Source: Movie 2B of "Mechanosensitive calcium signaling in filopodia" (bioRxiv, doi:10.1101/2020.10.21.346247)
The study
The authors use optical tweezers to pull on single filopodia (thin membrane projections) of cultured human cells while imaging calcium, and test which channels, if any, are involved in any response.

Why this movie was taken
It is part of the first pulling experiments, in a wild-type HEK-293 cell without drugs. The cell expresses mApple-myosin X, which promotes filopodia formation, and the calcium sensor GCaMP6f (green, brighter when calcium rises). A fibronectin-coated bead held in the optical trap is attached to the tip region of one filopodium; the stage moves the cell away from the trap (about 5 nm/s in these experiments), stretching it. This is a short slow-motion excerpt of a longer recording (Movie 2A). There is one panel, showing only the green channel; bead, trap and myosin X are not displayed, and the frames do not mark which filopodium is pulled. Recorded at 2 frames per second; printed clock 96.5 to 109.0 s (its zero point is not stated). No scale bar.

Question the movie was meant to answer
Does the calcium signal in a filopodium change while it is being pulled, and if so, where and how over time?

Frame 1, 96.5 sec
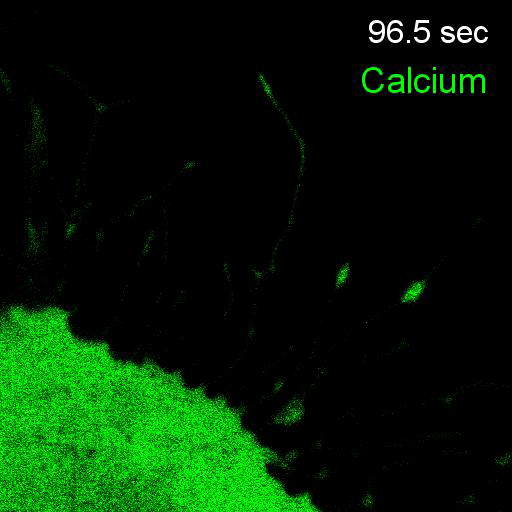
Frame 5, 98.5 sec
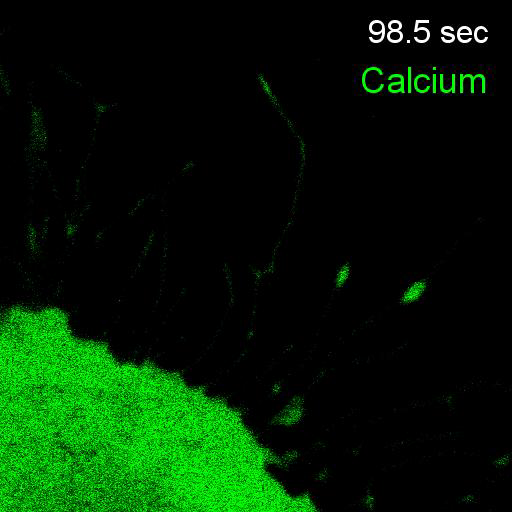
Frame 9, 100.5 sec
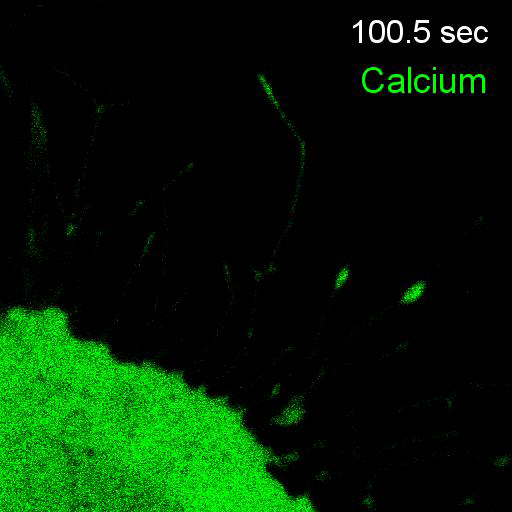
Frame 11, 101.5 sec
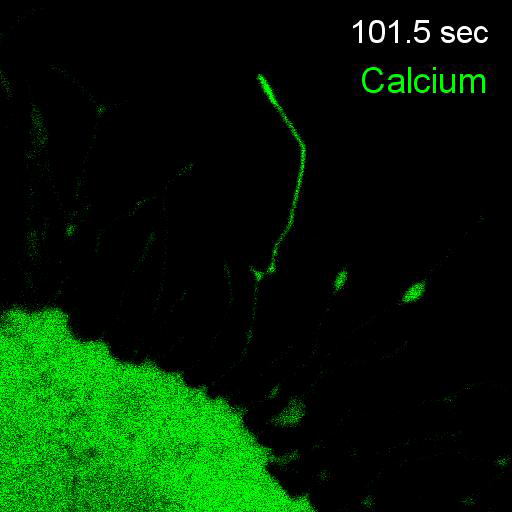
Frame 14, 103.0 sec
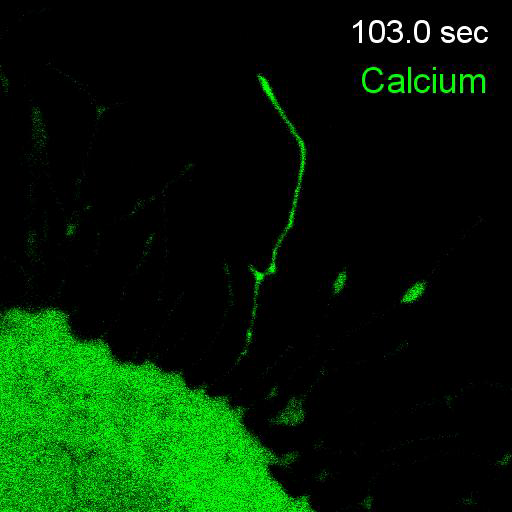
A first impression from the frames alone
Switch-like calcium onset at the distal end after a flat baseline, during a slow steady pull. Frames: GCaMP6f stays at baseline through frame 8. In frame 9 it steps up modestly at the tip and outer segment, in frame 10 it is strong from the tip past the bend, and in frame 11 it reaches the kink. The background pull rate of about 5 nm/s would move the cell only a few nanometres between frames, so a smoothly graded response to stretch would be expected to ramp. Inference: a threshold was crossed in the outer segment, such as a channel cluster opening, regenerative voltage-gated entry, or a sudden slip or rupture of an integrin-actin link. The small first step followed by a large one looks like a trigger plus amplification. GCaMP6f cooperativity could sharpen a smooth calcium rise, so this is not settled.

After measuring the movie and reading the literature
Abrupt calcium switch-on at a pulled filopodium's tip
In one slowly pulled filopodium, calcium jumps from near rest to full strength in its outer third within about half a second and then spreads towards the cell; the paper already reports this abrupt, tip-first start, and the cause of the jump cannot be told from the movie.

Untested first: no trap force at matching resolution, voltage, linear dye or blocker exists for this filopodium, so what sets off the jump is inference.

What is seen, in one filopodium, is that calcium stays low while a trapped bead is pulled, then turns on at the outer end. Tip brightness is 57-68 grey levels through frame 8, 81 in frame 9 and 184 in frame 10. As a fraction of plateau the outer bins go from 0.1-0.2 to about 1.0-1.15 in half a second; the kink is half-on near 101.4 s and the base near 102.3 s. Cell body and neighbours show no matching step. The first reader's description is right.

Movie 2A, the full recording, narrows it. The same filopodium flashed at full size at 50 s and largely reset by 57 s, and had a distal foot at 88-92 s that did not ignite. So the baseline is flat only in the excerpt, and a small first step is not a reliable trigger. Neighbours stand still from 32 to 50 s, but the bead had moved about 580 nm sideways at 42.5 s and kept drifting, so the flash cannot be read as a response to constant load. At 101 s the bead shows no recoil above about 10 nm at 2.5 s sampling, which weighs against a large slip.

Among three other pulled filopodia, one switches sharply and repeatedly (Movie 10), one grows in partial steps (Movie 6) and one fluctuates (Movie 3); two of three are clearly distal-first. An EGTA case has no shaft signal. Movie 10 is in amlodipine, which speaks against L-type channels being required for a sharp step.

I favour threshold-like influx in the outer third plus passive spread (55%). A clamped distal source with diffusion of 20-25 um2/s fits to the noise, better than a constant-speed wave, on coarse grids and one event. Against a simple threshold: onset forces span about 20-185 pN in eight filopodia, and the paper's plotted example rises over 8-10 s.

The source paper already states that calcium rises 'abruptly' and runs from tip to cell, citing this movie, and Fig 4F plots repeated sharp strokes. Tip-first filopodial entry is known in growth cones. The observation is real but essentially in the source paper; the 50 s flash is a weak lead that needs the trap log.

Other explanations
1. Slip or rupture at the bead or an integrin-actin link: about 12%. Against: bead moved about 0.95 px (37 nm, about 19 pN at the stated 0.51 pN/nm) smoothly from 87.5 to 100 s and no more than about 0.25 px (10 nm) per frame across onset; the bend stayed in its baseline range; ConA beads also give signals (paper). Not excluded: a slip under about 10 nm or one recovered within 2.5 s.
2. Smooth stretch-graded influx sharpened by the sensor: about 12%. For: foot at 88-92 s, stepwise growth in Movie 6, slow rise in Fig 1F. Against: size of the 0.5 s jump.
3. Spontaneous filopodial transient not caused by this pull: about 18%. For: the 50 s flash came while neighbours were still; 12% of unperturbed and 25% (2 of 8) of bead-bound unloaded filopodia signal (paper). Against: 9 of 11 when pulled (paper), sustained plateau here; and the 50 s flash was not load-free in any shown sense (see novel_case).
4. Imaging artefact: under 3%. A whole-cell brightness step exists at 27-30 s in Movie 2A but not at 50 or 101 s.

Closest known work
Nearest: the source preprint 10.1101/2020.10.21.346247 (opened): the same abrupt, tip-to-base, influx-dependent signal in pulled filopodia. Left as new: only the half-second detail, the diffusion estimate and the 50 s flash.
PMC3907062 (opened, passages): calcium entries in growth-cone filopodia start at the tip in 42-59%; differs in being store-operated, unpulled, neuronal.
PMC5146291 (opened, passages): L-type channels admit calcium at filopodia tips; no pulling.
PMC6689027 (opened, passages): same pulling geometry on myosin X filopodia, 3-5 pN periodic forces; no calcium imaging in the passages returned.
PMC5960674 (abstract only): optical-trap force pulses evoke cell calcium transients depending on stimulus strength; not filopodia.

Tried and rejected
My earlier reading of Movie 3 (and of the first tens of seconds of Movies 6 and 10) as a graded tip rise from a check is withdrawn: the fixed box missed the drifting tip; a wide box gives a flat start, then fluctuations. 'Distal-first in 3 of 3' is narrowed to 2 of 3. 'Still stage means held load' is rejected. Regenerative wave as necessary: not needed. The fit in a check used a wrong pixel size and is superseded; a check returned nothing. Template matching for Movie 2A's scale was uninformative; landmark distances give the same pixel size as the main movie. Treating Fig 1F as this recording: unproven, since its trace oscillates after onset and this one plateaus.

